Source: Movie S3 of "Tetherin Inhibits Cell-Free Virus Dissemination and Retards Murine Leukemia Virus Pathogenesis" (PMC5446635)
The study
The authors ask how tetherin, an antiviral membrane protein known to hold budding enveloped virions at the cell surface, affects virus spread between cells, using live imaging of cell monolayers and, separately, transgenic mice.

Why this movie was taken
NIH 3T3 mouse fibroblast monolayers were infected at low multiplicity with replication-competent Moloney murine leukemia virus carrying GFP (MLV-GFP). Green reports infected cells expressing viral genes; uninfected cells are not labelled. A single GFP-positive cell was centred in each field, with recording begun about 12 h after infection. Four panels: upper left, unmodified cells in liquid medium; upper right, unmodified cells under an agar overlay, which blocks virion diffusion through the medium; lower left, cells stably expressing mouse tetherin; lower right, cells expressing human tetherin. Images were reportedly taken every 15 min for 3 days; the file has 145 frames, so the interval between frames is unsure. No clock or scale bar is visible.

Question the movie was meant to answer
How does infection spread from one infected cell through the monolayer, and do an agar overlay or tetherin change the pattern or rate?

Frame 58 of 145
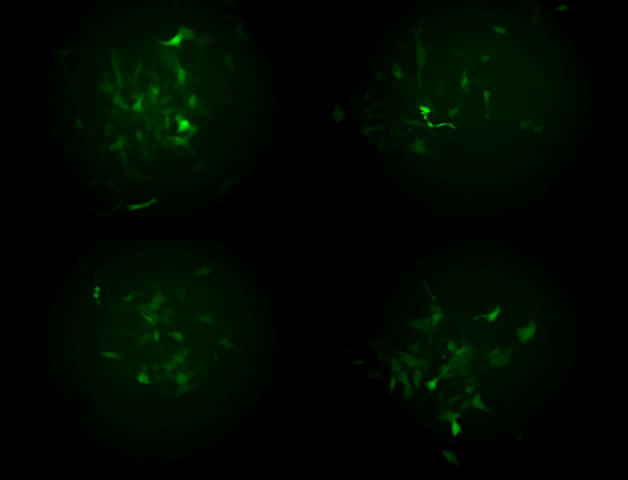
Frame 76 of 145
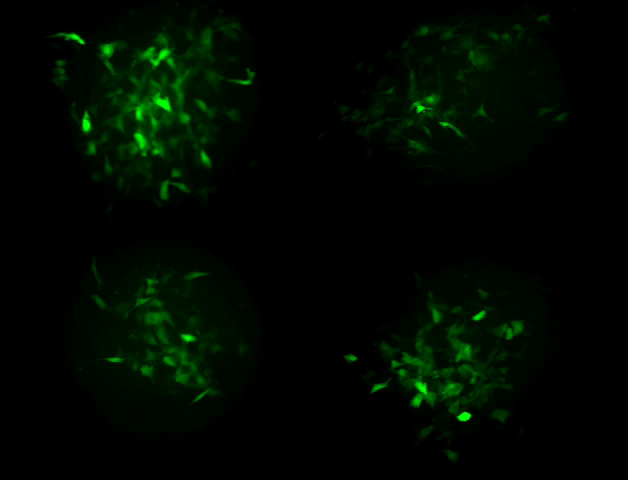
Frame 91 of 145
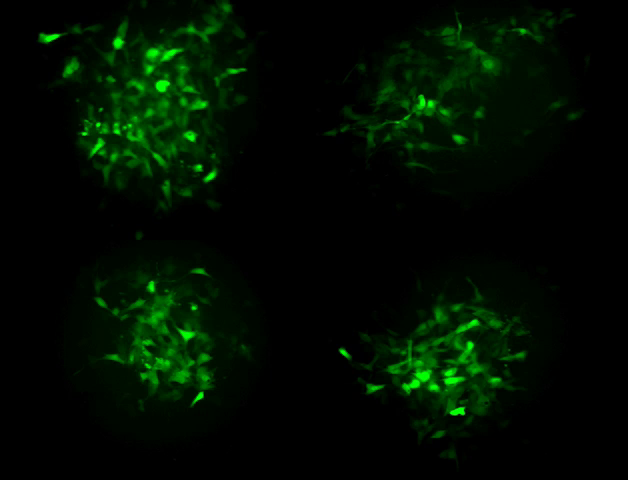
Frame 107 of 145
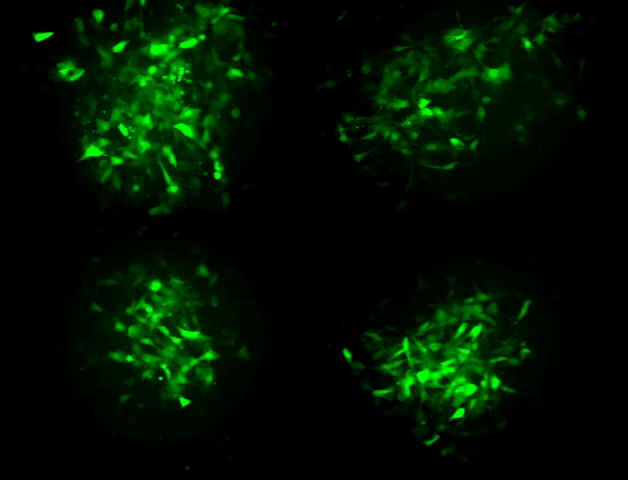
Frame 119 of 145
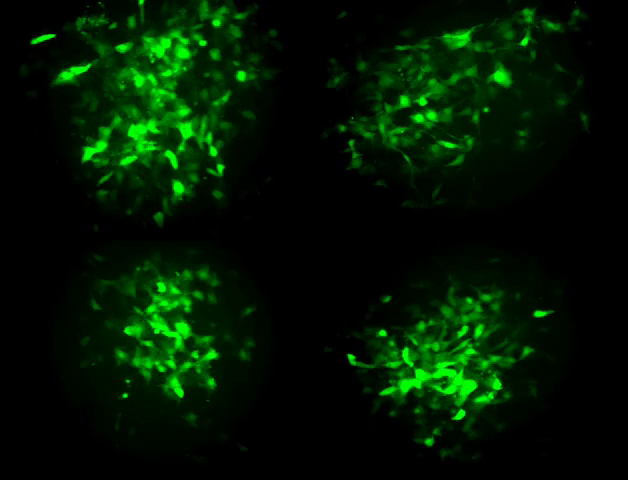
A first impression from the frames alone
The infected footprint is set early, then fills in instead of advancing at its edge. Seen: by about frame 58, scattered GFP-positive cells already mark out most of the final extent of the human-tetherin and agar groups. They also mark much of the mouse-tetherin group, which later gains a modest lower extension. For the next 80 or so frames these groups mainly become denser and brighter. Inference: pure contact spread should push a perimeter outward by roughly a cell layer per infection cycle. Early scattered seeding followed by infill fits better with early short-range virion dispersal or migration, then local transfer and division. Outward spread may then fail as cells reach contact inhibition, since MLV needs mitosis to integrate (established). Fall-off of illumination toward the field edge could create the same impression.

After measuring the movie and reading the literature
Infected patches fill in, then spread further
In eight movie fields, patches of mouse fibroblasts infected with a leukaemia virus fill in with little detectable outward growth for a while, but end larger than they were, so their final outline is not fixed early.

The tests that would settle the cause cannot be run: there is no nuclear or cycling label, no wide time-lapse, and the clipped images cannot be flat-fielded. What follows concerns geometry.

The first reader saw patches whose outline seemed fixed by about frame 58 and which then only thickened. The thickening is real. In eight of eight fields, four in each MLV movie, cell density inside the frame-58 outline rises.

A fixed final outline is not real. An outline around few cells is always small, so I compared equal numbers of cells. The frame-58 outline is still smaller than the late one in eight of eight fields, at 0.49-0.69 of its size, with every interval below 1. Lenient detection early and strict detection late do not remove this.

The reader was nevertheless right about part of the interval. Between frames 58 and 76 no field shows resolved extension; from frame 94 to the end, seven of eight do, and one liquid field stays flat. So either the edge pauses and restarts, or early counts are too low to show steady growth. Bright area also speaks for infill: 56-79% of its gain in this movie lies inside the early outline, whereas net cell counts gain more outside in all eight. Each measure is biased, in opposite directions. In agar, remote cells were present by frames 30-34, probably from other infections, so the outline looked complete too soon.

The cause is open. Infected cells move, a median 9-24 px over 20 early frames, and the pattern occurs with and without agar or tetherin. Early new cells do not appear nearer to known ones under agar or tetherin than in liquid, which gives no support to free virus as the main scatterer. But movement does not explain the late edge well: 249 of 308 tracks outside the early outline at the end were first detected there, although broken tracks inflate that number. Contact inhibition could slow an edge but does not stop it for good here.

The paper says MLV foci grow by spread to adjacent cells, alike with agar or tetherin. Its Figs 3 and 4 show gappy foci at 45 h and rising central GFP; Figs 1 and 2 show VSV. None separates edge from interior. MLV transfer resistant to a diffusion block is known. What remains is the timing of infill and extension in eight fields, a modest and ordinary result.

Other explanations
1. Early footprint, then permanent edge arrest by contact inhibition: about 7%. For: no resolved extension in frames 58-76 in 8 of 8; MLV needs division; one field is flat after frame 94. Against: larger late hull in 8 of 8; renewed extension after frame 94 in 7 of 8. A temporary slowing is not excluded. EdU or a nuclear label is needed and absent.

2. Early short-range free-virion dispersal: about 15% as main cause of the scatter. For: some early new tracks begin 48-138 px from any detected cell. Against: early new-track distances are not shorter under agar (median 22 and 33 px) or tetherin (13-19) than in liquid (14-15). Undetected dim cells and separate primary infections confound this.

3. Vignetting, clipping and field limits create part of the plateau: about 60% as a contributor in agar and liquid. For: background clips to black outside a circle; several foci touch borders. Against as a full account: mouse tetherin grows within the lit circle. True flat-fielding cannot be done on clipped 8-bit data.

4. Other primary infections join: about 60% in main agar. For: remote cells by frames 30-34; MOI is 0.01 in the legend and 0.001 in Methods. No wider time-lapse view to test it.

5. Late hull growth is dim cells brightening: about 5%; mismatched thresholds keep it.

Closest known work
Nearest: PMC5446635 (opened), same movies; MLV foci grow by spread to adjacent cells, unaffected by agar or tetherin. Left over: infill with little resolved extension in frames 58-76, then a larger outline.
PMC2709449 (opened, passages): MLV transfer, including to NIH 3T3, resists methyl cellulose that blocks cell-free virus. Same contact mechanism; no focus geometry.
PMC6267451 (opened, passages): review of travelling waves, eclipse-phase delay and long-distance dispersal. Same class of behaviour; mainly influenza and theory.
PMC4650138 (opened, passages): MLV depends on cell division; no foci.
PMC3017029 and PMC3236854 (not opened, search entries only): tetherin and HIV-1 or FIV spread.

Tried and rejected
Background-subtracted masks: dominated by background steps and codec rings. Raw hulls: grow with cell number, so matched-number resampling was added and repeated by window. Single frames: checked by pooling. Brightening: mismatched thresholds. Fifth-farthest radius rises in 8 of 8 fields but also rises with cell number, so not relied on.

My earlier claims narrowed: 'cells accumulate in outer rings to the end' fails in the liquid fields; 'movement scatters the seeds' is not established, given the 249 of 308 tracks first seen outside. The VSV contrast is weaker than first stated: the interior share of net cell gain in MLV is 9-45%, in VSV at most about 15%, and 3 of 8 MLV fields (main mouse tetherin 9%, other agar 13%, other human tetherin 14%) fall in the VSV range; windows and frame intervals differ and VSV may lose cells. VSV serves only to show that the hull measure detects an advancing edge (frames 40->75 ratios 0.06-0.31); its spot densities above 5 show the counter is not capped at the MLV value.

Not possible here: flat-fielding of raw data, wider time-lapse, nuclear or EdU labels. Literature searches match titles and abstracts only.

